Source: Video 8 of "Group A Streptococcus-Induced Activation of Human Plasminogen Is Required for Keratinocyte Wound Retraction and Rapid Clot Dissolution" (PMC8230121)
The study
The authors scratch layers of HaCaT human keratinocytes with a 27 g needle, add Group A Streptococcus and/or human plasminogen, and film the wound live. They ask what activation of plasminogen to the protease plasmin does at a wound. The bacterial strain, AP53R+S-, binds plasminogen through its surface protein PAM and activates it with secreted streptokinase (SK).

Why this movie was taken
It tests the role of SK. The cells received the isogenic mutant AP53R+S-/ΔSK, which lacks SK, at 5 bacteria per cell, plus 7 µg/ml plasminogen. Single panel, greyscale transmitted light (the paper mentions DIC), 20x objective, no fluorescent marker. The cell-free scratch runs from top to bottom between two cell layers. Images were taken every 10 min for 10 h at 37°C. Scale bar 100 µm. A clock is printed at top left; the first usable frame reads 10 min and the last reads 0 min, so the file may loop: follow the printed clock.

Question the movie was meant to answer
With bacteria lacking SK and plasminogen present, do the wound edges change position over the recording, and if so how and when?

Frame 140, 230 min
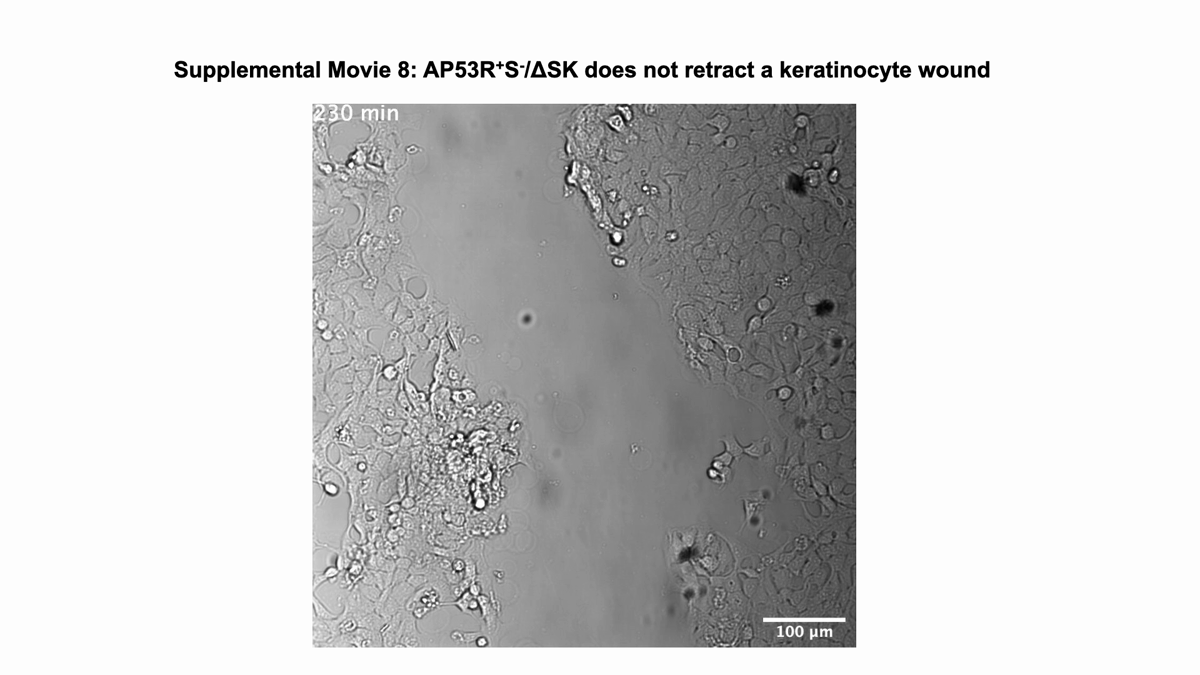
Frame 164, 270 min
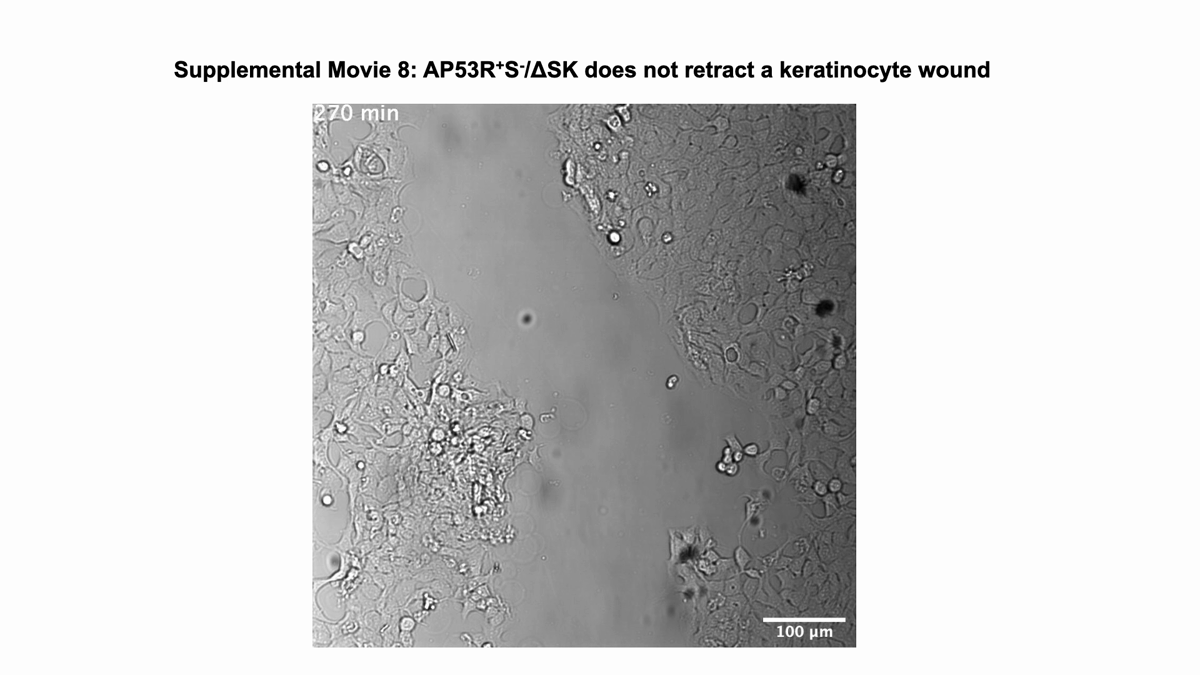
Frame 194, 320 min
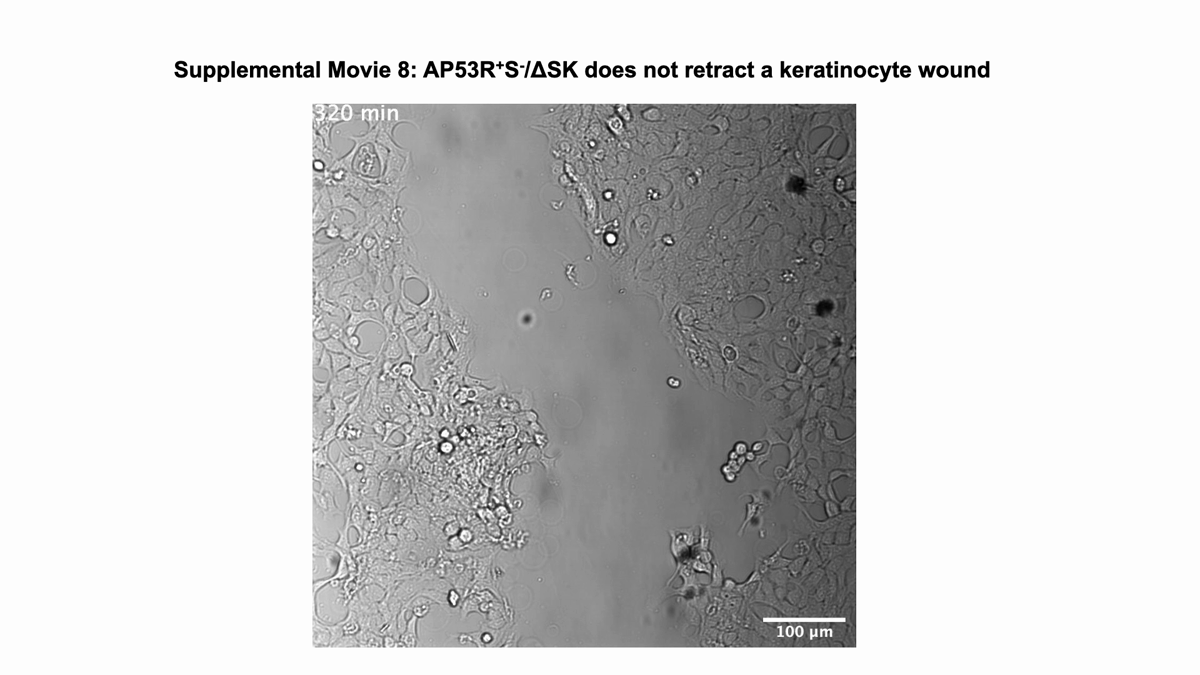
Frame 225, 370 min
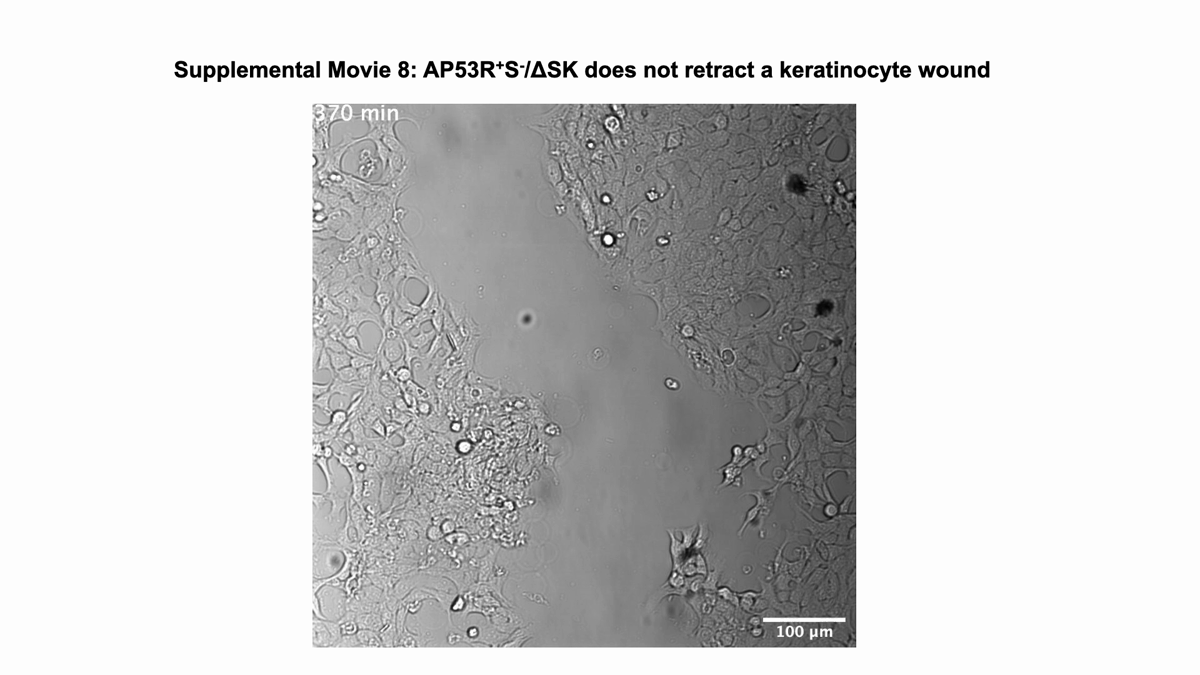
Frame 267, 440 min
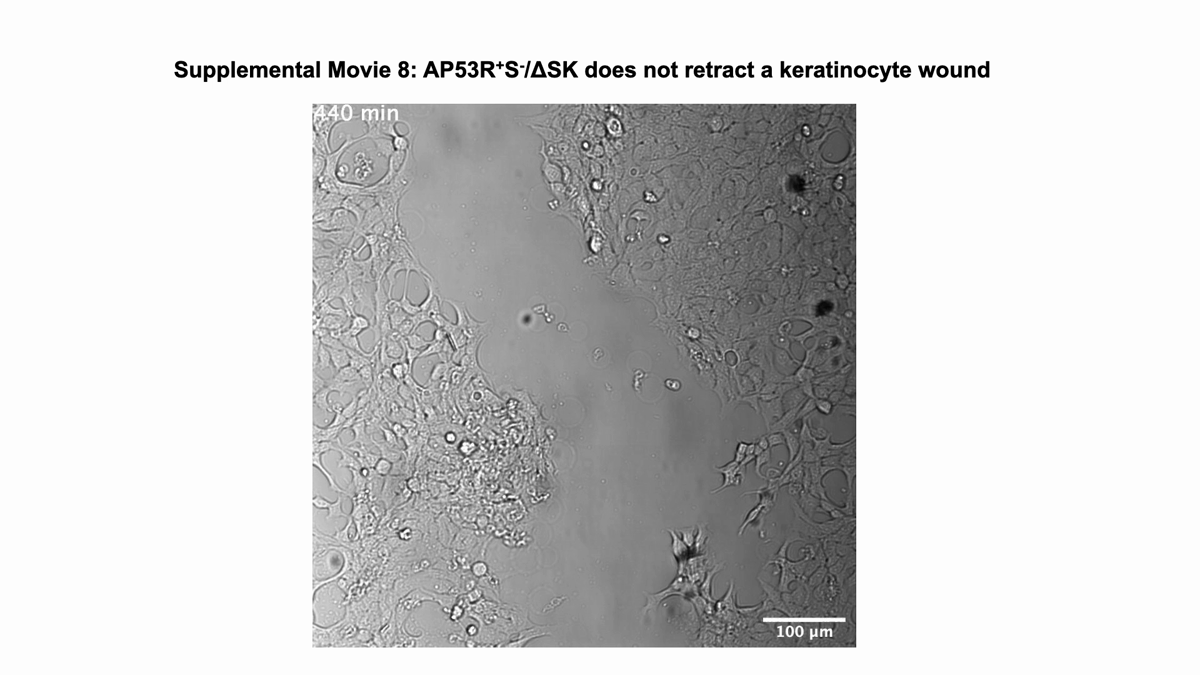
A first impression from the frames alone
Small interior holes persist for hours while the far larger wound gap narrows. Seen: a smooth rounded hole in the left sheet above the heap is present by about 210 min and stays near the same place to 600 min; others join it, and none clearly seals for good. Over much of that time the outer margins advance. Established: epithelia often close small gaps by crawling or by an actin purse-string. Inference: if cells can crawl at the wound but not seal small holes, the holes may sit at a mechanical balance between sheet tension and rim tension, or the matrix inside them may have become less adhesive than the scratched surface.

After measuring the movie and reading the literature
Holes in skin-cell sheets persist, grow or seal
Some rounded cell-free holes inside the skin-cell layer stay open for hours while the scratch narrows, but others of the same size shrink and seal, so the reader's rule that small holes cannot close is wrong.

The strongest statement made by the reader, that small interior holes do not seal while the scratch narrows, does not survive. Of six clear sites followed, two stayed open, two sealed, one was covered and then held a new hole, and one was partitioned. The decisive case is a smooth round hole about 40 um across in the right sheet: it shrinks steadily from about 430 min and is gone by 590-600 min, and a neighbour had vanished by about 410 min.

What survives is narrower. The hole the reader pointed to is real. It is sharp from 140 min to 600 min and stays open during hours in which the scratch loses about a quarter of its area. It is not static, ranging between about 510 and 1265 um2 with no net growth; a right-sheet hole falls to about 300 um2 and reopens beyond 1300 um2; a third site roughly doubles. More rounded holes are visible at 590 than at 200 min. Whether the scratch truly widens again late is uncertain, because the background becomes grainy and one width test failed.

Openings inside the sheets occur in all five other movies opened, including plasminogen without bacteria. Only that one clearly combines them with early narrowing. With one field per treatment and no untreated movie, no treatment effect can be claimed, but bacteria and streptokinase are not required.

The proposed mechanisms are not supported. A preferred size conflicts with several-fold changes and with one hole sealing from a size at which another persisted. Less adhesive matrix inside holes is unstained and so untested, but cell margins do enter and cover some holes, and HaCaT sheets are known to close 100 um holes even over a non-adhesive coating. The likelier account is an unremarkable one: cells seeded to 90% confluence, some gaps present from the start, and local tension, rounding and cell loss deciding each hole's fate. That cause is inferred. The paper's permeabilization assay makes stress plausible, while its fixed actin field for this mutant at 8 h shows no obvious hole or ring, a mild point against generality, although the field is small.

The paper measures wound width and reports the narrowing; holes appear unmarked in its panels. Persistent and closing holes in monolayers are known from patterned HaCaT gaps (PMC4309897) and from models of MDCK holes (PMC13469578). This is a minor new case of a known kind.

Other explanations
1. Mechanical balance with a preferred hole size (reader; about 7%). Needed test: area tracking of every hole; only four sites could be traced. Result so far is against: A varies about 2.5-fold, R1 about 5-fold, C doubles, and D, of similar size to A, seals. For: rounded rims.
2. Matrix inside holes made less adhesive (about 8%). Needed test: matrix staining, not available. Against: D and D2 seal and cell margins enter C; this strain lacks SK; holes occur with plasminogen alone and with bacteria alone; HaCaT always closed 100 um non-adhesive holes. For: added plasmin gives large holes.
3. Bacterial toxicity as main cause (about 12%). Needed test: uninfected, untreated sheet; none filmed. For: permeabilization higher with bacteria, late background granularity with more holes. Against: Movie 4 has no bacteria and similar openings.
4. Artefact (about 3%): rims are two-sided, debris moves inside holes and images are not repeats. A very thin lamella cannot be excluded in transmitted light, notably in A at 40-100 min.

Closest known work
PMC4309897 (opened in passages), nearest: HaCaT around patterned circular gaps; 100 um gaps close whether adhesive or not, larger non-adhesive ones often fail. Same cell line and closure question; differs in patterned holes, no bacteria or scratch. What is left as new: unpatterned 25-45 um holes in one stressed sheet, some persisting for hours and some sealing.
PMC13469578 (opened in passages): model of spontaneous holes that close or persist, citing MDCK on soft gels with long-lived holes of about 7 h. Same mixture of short- and long-lived holes; differs in cell type, substrate and no wound.
PMC8230121 (source, opened): same movie, wound width only.
PMC12527913, PMC4510701 (abstracts in search, a check, not opened): curvature and geometry of gap closure.
PMC2009998 (search opening only, a check, not opened): plasminogen activation and 3T3 monolayer shape.

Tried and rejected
My own first draft said holes mostly enlarge; withdrawn as a general claim, since net growth was measured in 2 of 4 traced sites and 2 further sites sealed. Strict texture segmentation missed most holes. A looser one under-filled large holes, marked false patches, and failed late in Movies 1, 3 and 9, where its falling hole areas and large gaps in 3 and 9 disagree with the images. First ray casting stopped at debris. Rim tracing fails for R2 after 520 min, the Movie 4 hole before 540 min, and parts of Movie 9. Fixed-threshold gap width failed. Not run: full census, preferred-radius or growth-threshold test. Searches found no direct match for HaCaT holes with bacteria or plasminogen.

